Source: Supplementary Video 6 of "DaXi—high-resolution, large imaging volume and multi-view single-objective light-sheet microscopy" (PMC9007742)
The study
The authors build a light-sheet microscope with one objective near the sample, which lights and views the sample from two directions, and try it on zebrafish and Drosophila samples.

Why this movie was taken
It is a proof of concept for imaging many samples in turn. Nine zebrafish embryos, tg(h2afva:h2afva-mCherry) with labelled nuclei (561 nm), lie in 0.1% agarose with tricaine in one glass-bottom dish at about 28 °C, mounted to favour the posterior. No other treatment is given. After a title card, a 3 × 3 grid shows fish0 to fish8. Each panel should be a maximum projection of a 1,000 × 800 × 300 µm volume. Colour is depth, not a second marker: blue to red along the printed bar (µm); elsewhere in the paper blue is nearest the coverglass. Scale bar 200 µm. Stated age is roughly 10 to 16 hpf, 100 time points. Timing is inconsistent: the caption gives 167.5 s per fish per stack and 4.6 h, the text about 4.5 min per round and 8 h; the printed clock reaches 392.5 min.

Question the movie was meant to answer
How does each embryo, especially its posterior, change over the recording, and how alike are the nine?

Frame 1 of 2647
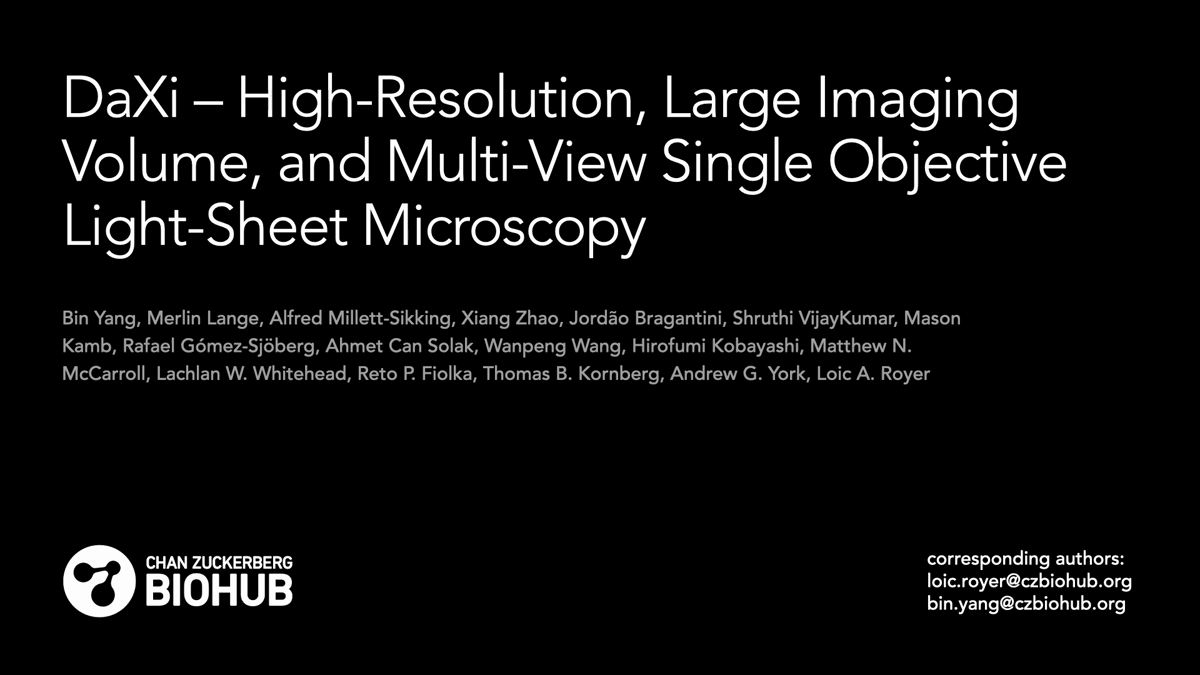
The system is the zebrafish embryo as it turns from gastrulation to building its trunk and tail. At about 10 hpf, known work tells us, epiboly has just closed over the yolk and the tailbud forms at the posterior pole. Mesodermal progenitors there supply the presomitic mesoderm, while notochord and neural tube extend along the midline. In zebrafish, though, the presomitic mesoderm lengthens largely by compaction and cell rearrangement, with neuromesodermal progenitors contributing mainly late (PMC7612712). Fgf and Wnt signals keep posterior cells immature and motile. As cells leave that zone, an oscillating her/hes clock sets the rhythm of somite formation, roughly one pair every 30 min at 28 °C, so about a dozen or more pairs would normally be present by 16 hpf. The tailbud later lifts off the yolk.

H2afva-mCherry is incorporated into chromatin, so it reports the position, density and division of nuclei in all tissues, but not cell identity or clock activity. Tricaine suppresses muscle twitching, and should leave segmentation largely unaffected. Nine untreated siblings-in-kind under the same conditions ask how reproducible posterior elongation and its pace are.

This frame is only the title card: no embryo is visible, so the starting stage and the differences between fish cannot yet be judged.

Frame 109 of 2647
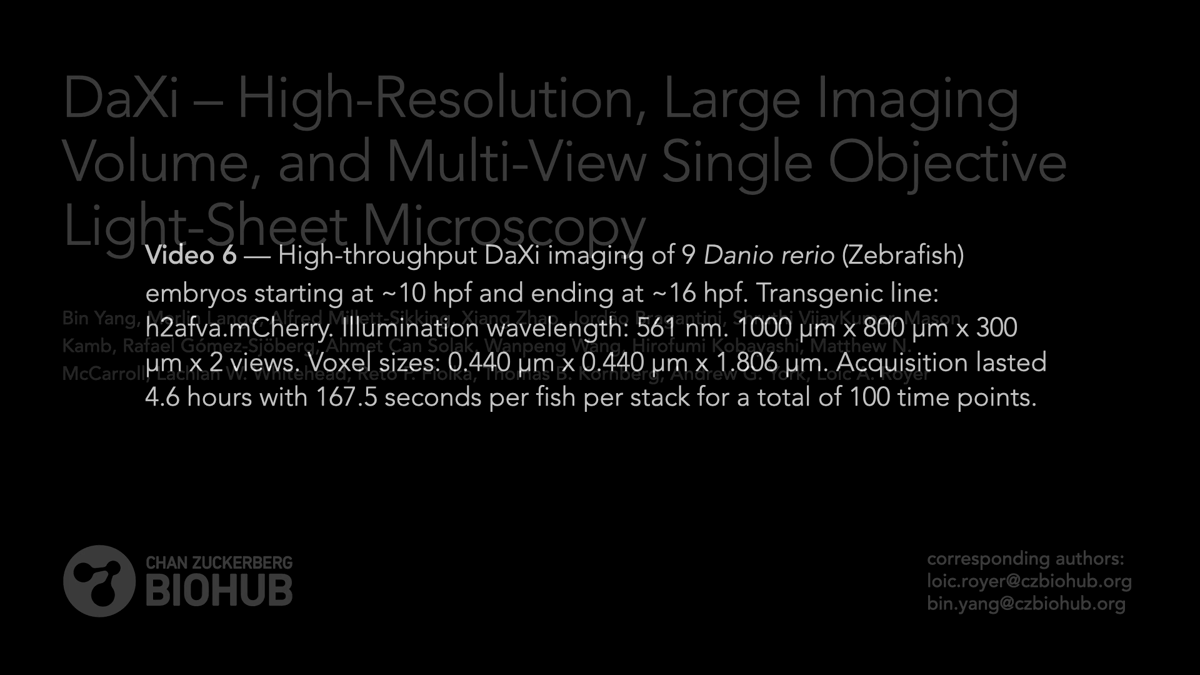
No embryo has appeared yet, so nothing about the living system can be read from this interval; the title card is giving way to a caption. The caption does set what the embryos' biology must be judged against: it gives about 10 to 16 hpf, a 6 h span, yet says acquisition lasted 4.6 h. This matters for the segmentation clock. At the known pace of roughly one somite pair per 30 min at 28 °C, 4.6 h would allow about nine pairs and 6 h about twelve, so tempo cannot be judged from the caption alone, and the embryos' own morphology will be the better guide to stage.

The sampling also limits what the H2afva-mCherry nuclei can reveal. With minutes between stacks, tissue flows and axis extension should be easy to follow, whereas a mitosis, whose condensed phases last only minutes in such embryos, may be caught in just a few time points.

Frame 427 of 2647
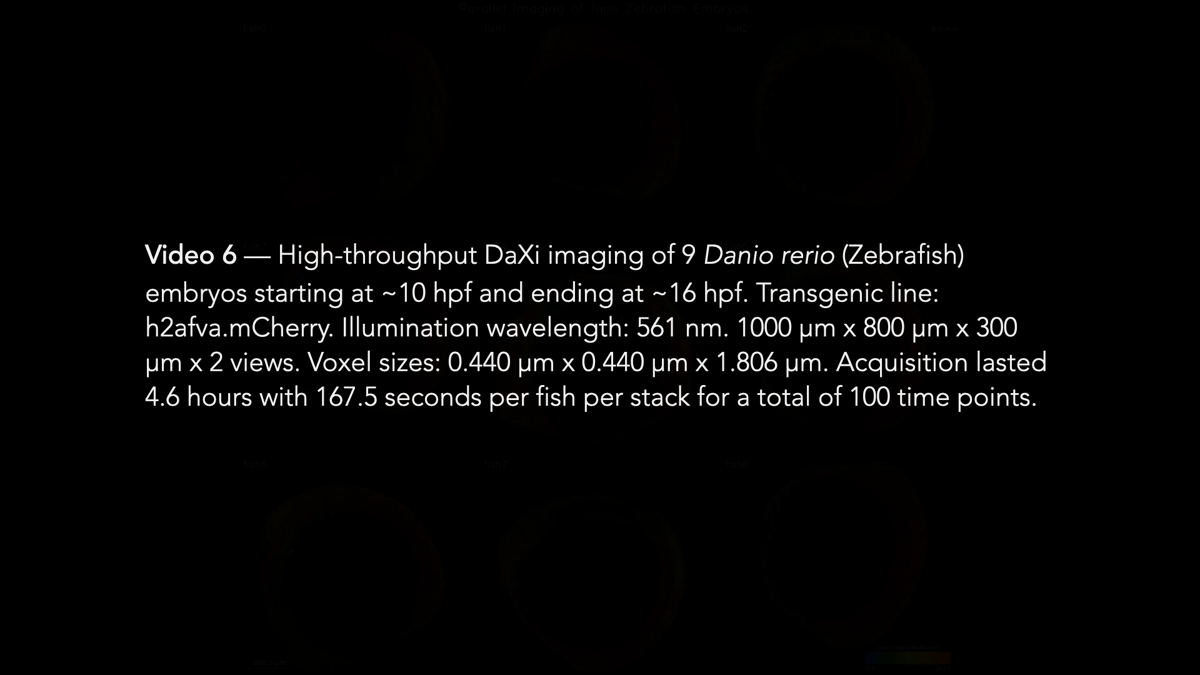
The embryos are only now beginning to show, as faint rounded outlines behind the caption, so no developmental change can be read from this interval. The brightening is the video fading in, not H2afva-mCherry being switched on.

The outlines already fit embryos still curved around the yolk, as expected near 10 hpf. The blastoderm has spread over a large, spherical yolk cell, so labelled nuclei would lie in a thin shell around it. The yolk interior holds no nuclei, since the yolk's own nuclei sit in a syncytial layer at its surface. That probably explains the signal at the rims and the dark centres, though a shell seen edge-on would also look brightest at its rim, and the fade hides weaker signal. The tailbud, the midline and any somites cannot yet be made out, so stage and differences between fish remain open.

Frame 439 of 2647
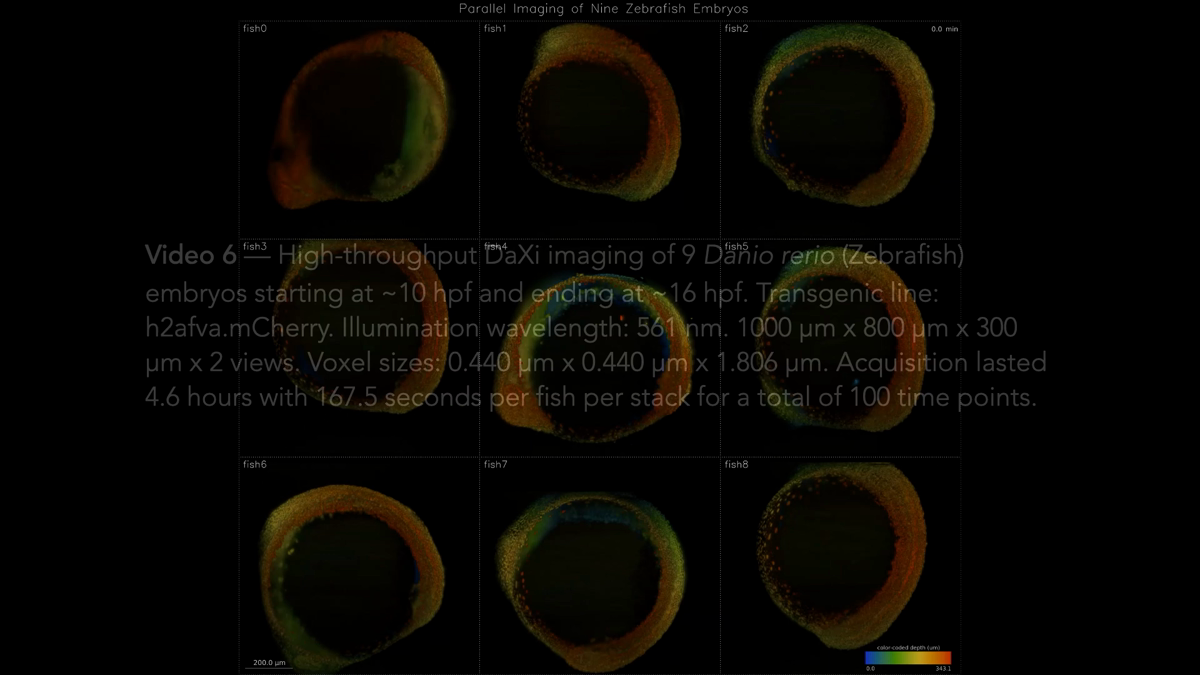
At the clock's zero point, the embryos have a clear dorsoventral asymmetry: convergence has gathered most cells into a thick axis bent around the yolk, leaving the opposite, ventral side thinly covered. H2afva-mCherry nuclei are packed in this arc, while in fish1, fish2 and fish8 the rest of the yolk margin carries only well-spaced nuclei. Those probably belong to flat enveloping-layer cells or the yolk syncytial layer, which this marker cannot separate. Nothing has developed over this interval; the video is still fading in.

Several embryos, such as fish0, fish4 and fish8, thicken at an axis end, as a head rudiment or tailbud would, but which is which is not yet certain. Clear somite boundaries cannot be made out. All nine look broadly similar in stage, with fish0, fish4 and fish7 probably differing mostly in mounting angle.

I should refine my reading of the dark centres: a complete shell would project nuclei across the yolk, so its near and far caps probably lie outside the volume or are too dim.

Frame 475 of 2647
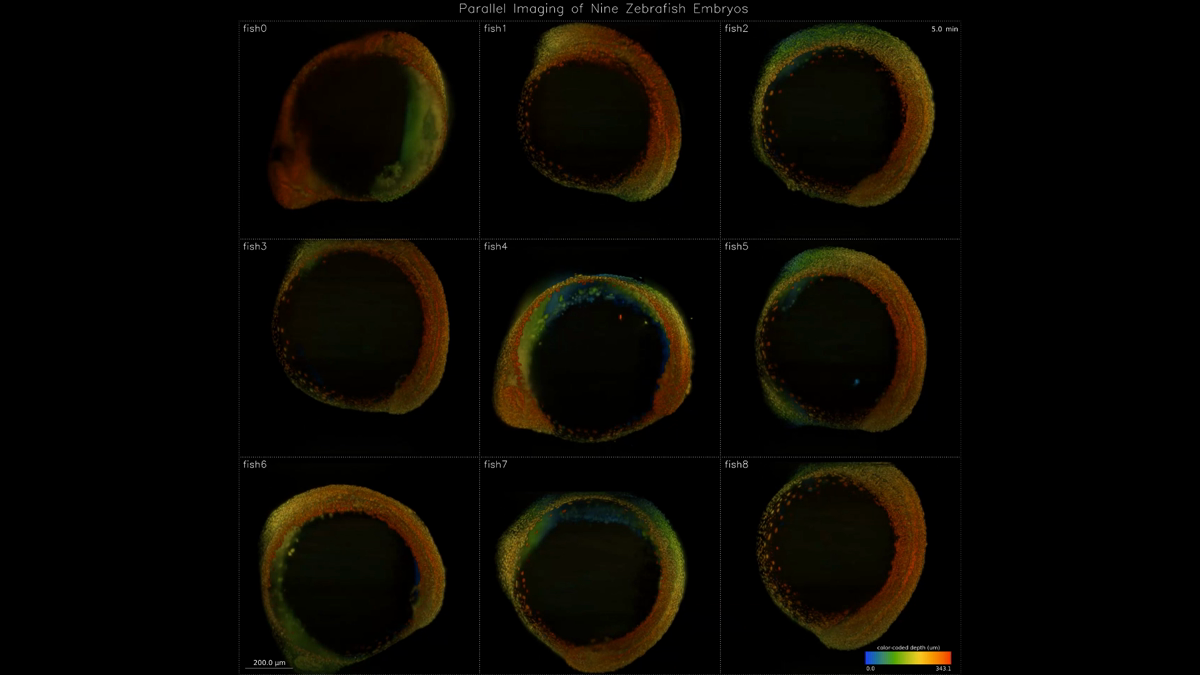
The embryos show no clear change in shape over the clock's first 5 min, as expected for a system in which axis extension takes hours and each somite pair about half an hour.

With the caption gone, the axis shows its organisation better. Segmentation is already under way: in fish2 a row of curved, nucleus-poor borders roughly 50 µm apart crosses the anterior trunk, and fish1 has rounded blocks at the same level. These are probably four or more somites, with others perhaps hidden further forward. A bud-stage embryo at 10 hpf has none, so the recording probably starts somewhat later. Behind them, H2afva-mCherry nuclei line up in strands parallel to the long axis, clearest in fish3, fish6 and fish8, probably neural tissue over still unsegmented mesoderm.

The end that meets the thin ventral yolk cover in a blunt step, best seen in fish3, is probably the tailbud, leaving the broader opposite end as the head. A small rounded feature on its yolk-facing side, in fish0, fish3 and fish6, lies where Kupffer's vesicle, the left-right organiser, forms, but nuclei alone cannot identify it.

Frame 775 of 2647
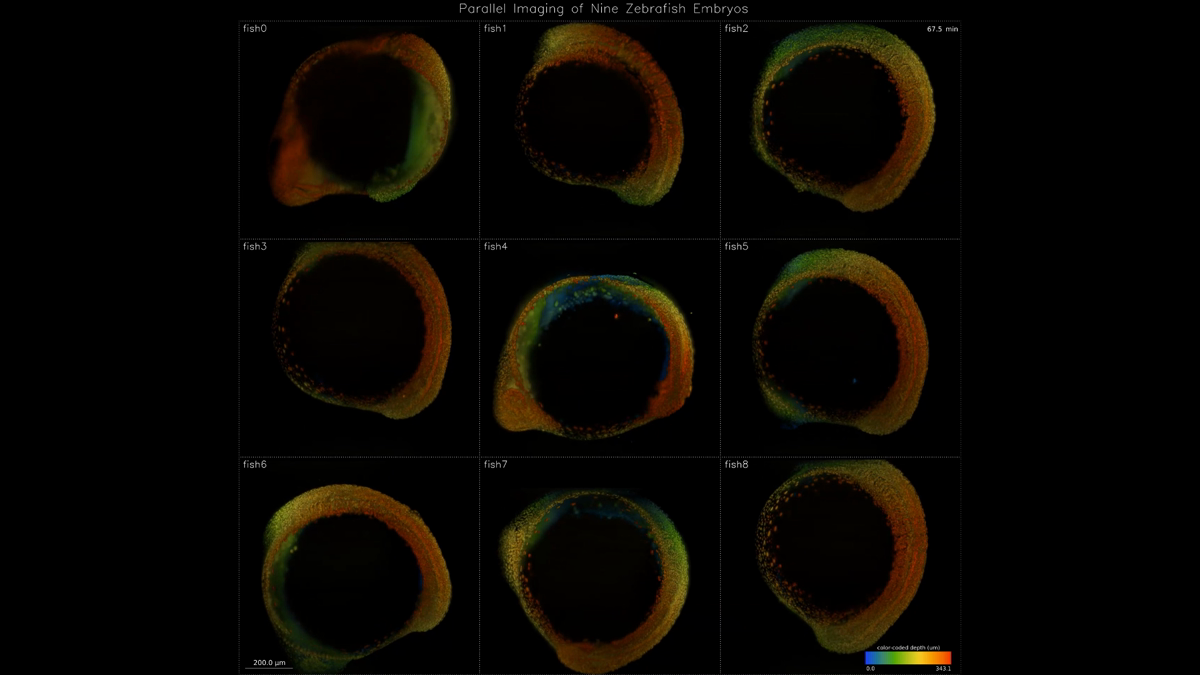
Over this hour the embryos push their tailbuds outward while adding somites. In fish1, fish3 and fish6 the tail end becomes a fuller, rounder lobe with a sharper step onto the thin ventral yolk cover, having moved only some 20 µm. The rest of the outline stays nearly fixed, so axis extension fits better than whole-embryo rotation or drift. In fish2 about two clear somite borders appear behind those seen at 5 min, close to the known pace at 28 °C, and in fish1 the anterior trunk sharpens into a row of separate blocks. Segmentation is therefore advancing tailward while the tissue behind it stays unsegmented. Compaction and rearrangement of presomitic mesoderm probably contribute to the extension, as in other zebrafish work (PMC7612712), but these nuclei cannot be followed individually.

The small rounded feature on the yolk side of the tailbud in fish0, fish3 and fish6 shrinks and fades. Kupffer's vesicle normally collapses around the 14-somite stage (PMC12211557), so this could be a collapsing vesicle in embryos older than stated, or some other structure being covered by the bud. The rounded feature in the broad lobe of fish4 is probably an eye rudiment, marking that end as the head. The posterior change runs in the same direction in most fish, though mounting makes fish0 and fish7 hard to compare.

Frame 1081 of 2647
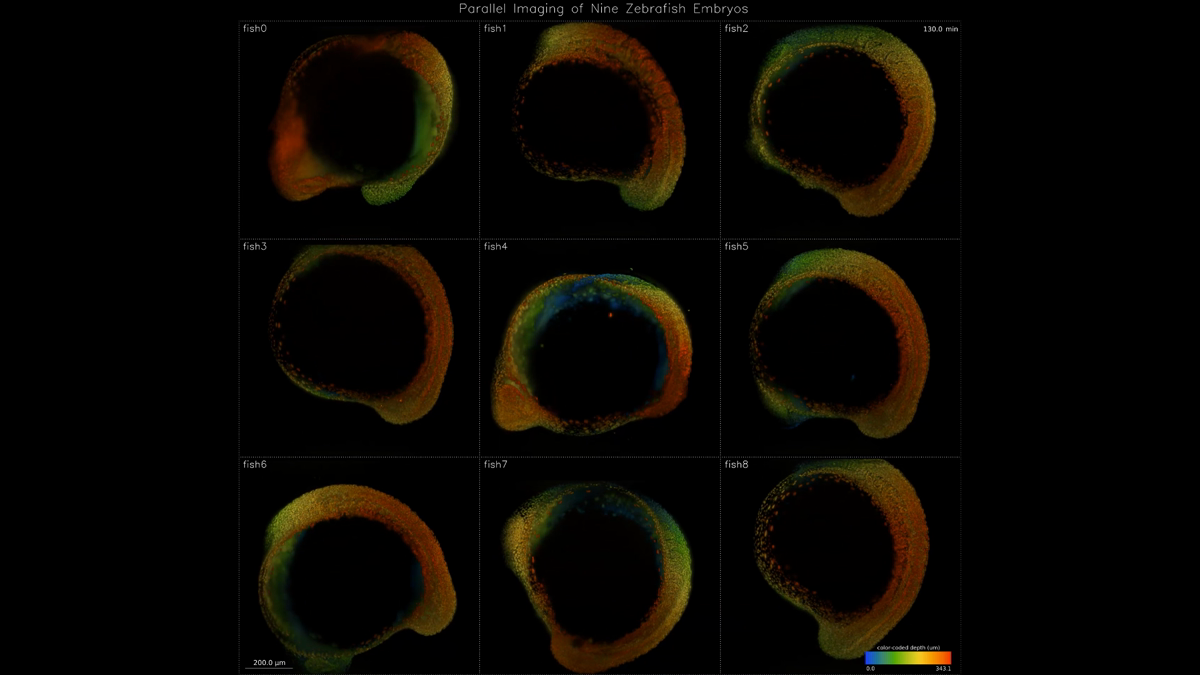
The embryos are now shaping a distinct tail: the tailbud becomes a rounded knob and the yolk beside it is drawn inward, so the simple arc around the yolk is lost. The notch on the ventral side deepens steadily in fish0, fish1, fish6 and fish8, with little sudden movement. The bud tips advance only some 20–30 µm, but this understates elongation: the somite blocks of fish1 and fish2 slide about 20 µm the other way, toward the head, so the axis lengthens between them. Probably, tissue rearrangement and the lengthening notochord push the axis out, while the yolk yields beneath the tail base; nuclei cannot show those forces.

Fish1's row of somite blocks, already forming earlier, is now rounded and separated by crisp nucleus-poor borders, and fish2 has gained one more clear border, perhaps two, tailward. In fish4 the rounded head feature is sharper, supporting an eye rudiment.

A prominent bud together with a row of somites supports a start later than 10 hpf. The sequence is shared, but fish4's tail is hard to compare in this mounting.

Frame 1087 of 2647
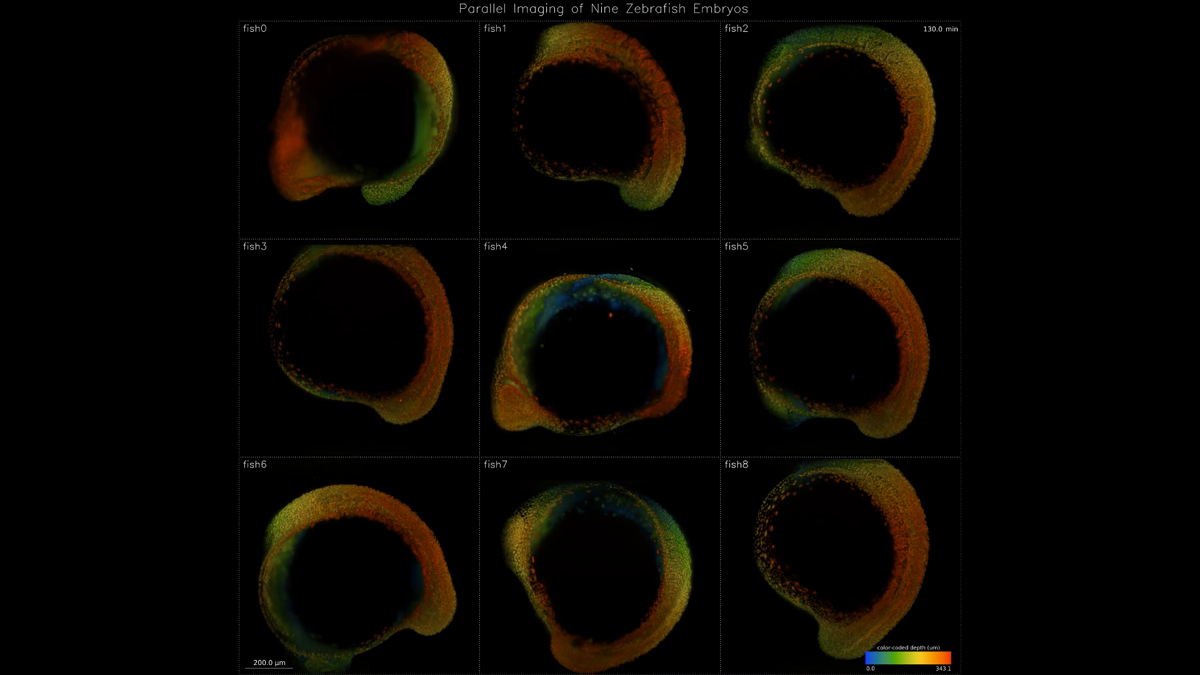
The embryos have not advanced: the clock still reads 130.0 min and every tailbud, yolk notch and head keeps its outline, so this is the same time point shown again, not a pause in development.

The held view does show how trunk tissue is ordered along the axis. In fish1, H2afva-mCherry nuclei form rounded blocks with dark, nucleus-poor edges in the more anterior trunk, and fish2 has a similar, fainter row with borders roughly 50 µm apart. Toward the tailbud these give way to continuous lengthwise strands and then to an evenly packed bud. That order fits segmentation running from head to tail, with somites forming in front of still unsegmented presomitic mesoderm and progenitors in the bud, though the projection may hide boundaries elsewhere. The dark seams between the strands in fish1, fish2 and fish5 are probably tissue borders, such as those beside the notochord or neural tube, which a nuclear marker cannot identify.

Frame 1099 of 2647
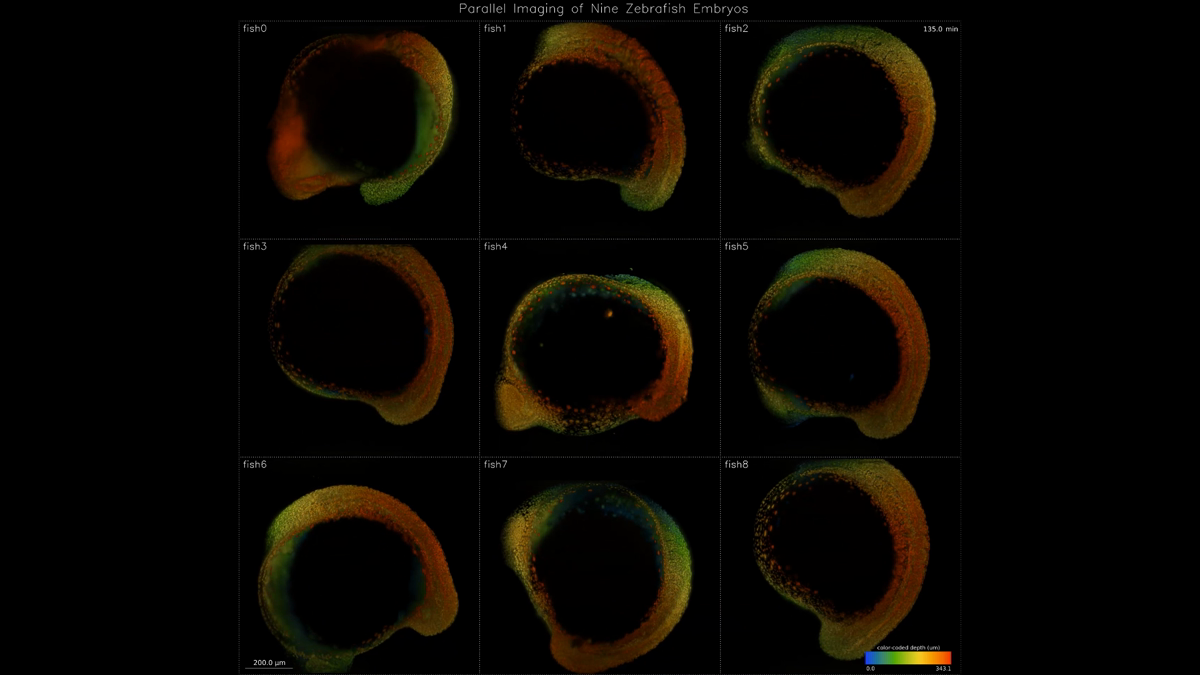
Over these 5 min the embryos continue the same slow elongation: the tailbuds of fish0 and fish6 may edge outward by a few micrometres, while the other outlines and fish1's somite blocks barely change.

Fish4 is the exception, but its sudden change is not growth. Within one 2.5 min step, at 135 min, its blurred tissue at the low end of the depth scale largely disappears, the head and a speck within the yolk both register at lower depth, and nuclei at the high end come into view, while the outer outline moves less than 10 µm. This suggests that fish4 settled or its imaged volume was moved in depth, perhaps with slight tilting. The lost signal is therefore not cell death.

The new slice shows fish4's anatomy better. An oval contour within the head strengthens the eye-rudiment reading, and a blunt tailbud now meets a ventral yolk cover of scattered nuclei. Fish4 may therefore lag its siblings less than it seemed, with its tail previously hidden by mounting.

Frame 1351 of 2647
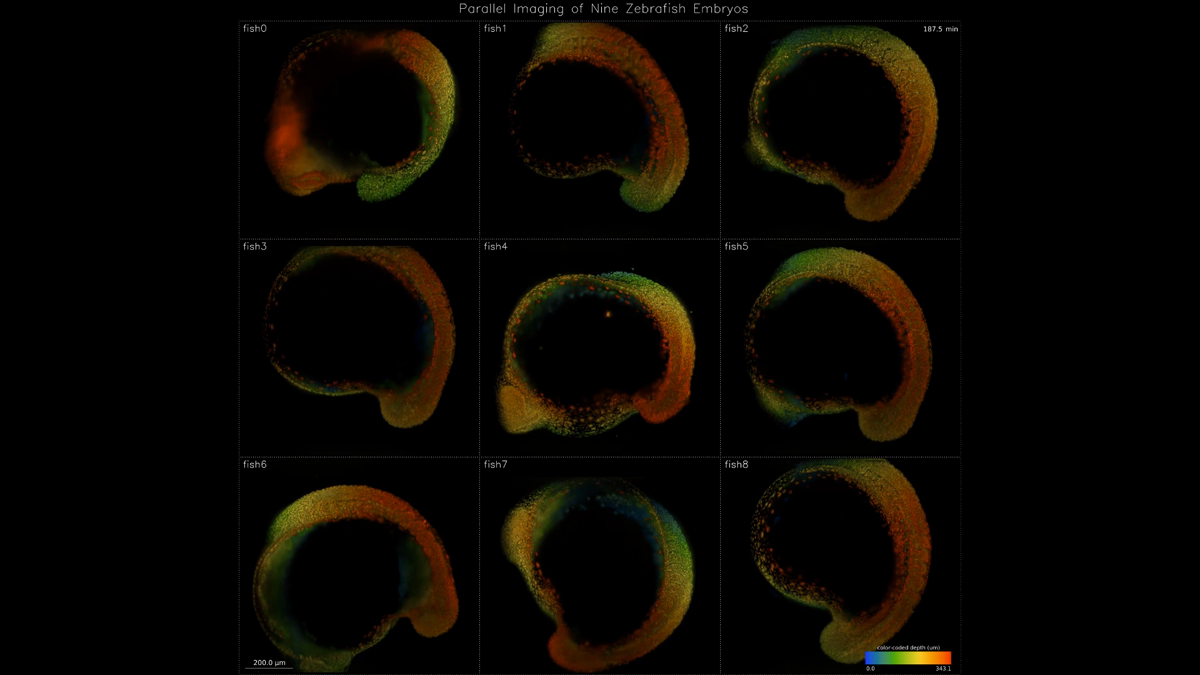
The tailbuds are turning from blunt lobes into rounded knobs with a narrow base, so the tail is being set apart from the yolk. Over these 52 min the notch beneath the bud deepens steadily, most clearly in fish3, fish6 and fish7. In fish2 and fish3 the tip moves only about 20 µm, while fish0's tip shifts along the yolk toward the head, so the tail is curling ventrally as well as lengthening. Probably the presomitic mesoderm keeps narrowing and extending as the notochord stiffens, while the ventral surface stays shorter than the dorsal one.

Fish4 now follows the same course: its bud rounds off and a notch opens against the ventral yolk cover with no further jump, which supports mounting rather than developmental delay as the reason it had looked different.

Fish2's somite row extends one or two borders further back, close to the one or two pairs expected at 28 °C in this time, while its older anterior borders are bending into chevrons. The clock therefore appears to be running at roughly the usual pace in this fish, though the newest borders are too faint to time exactly.

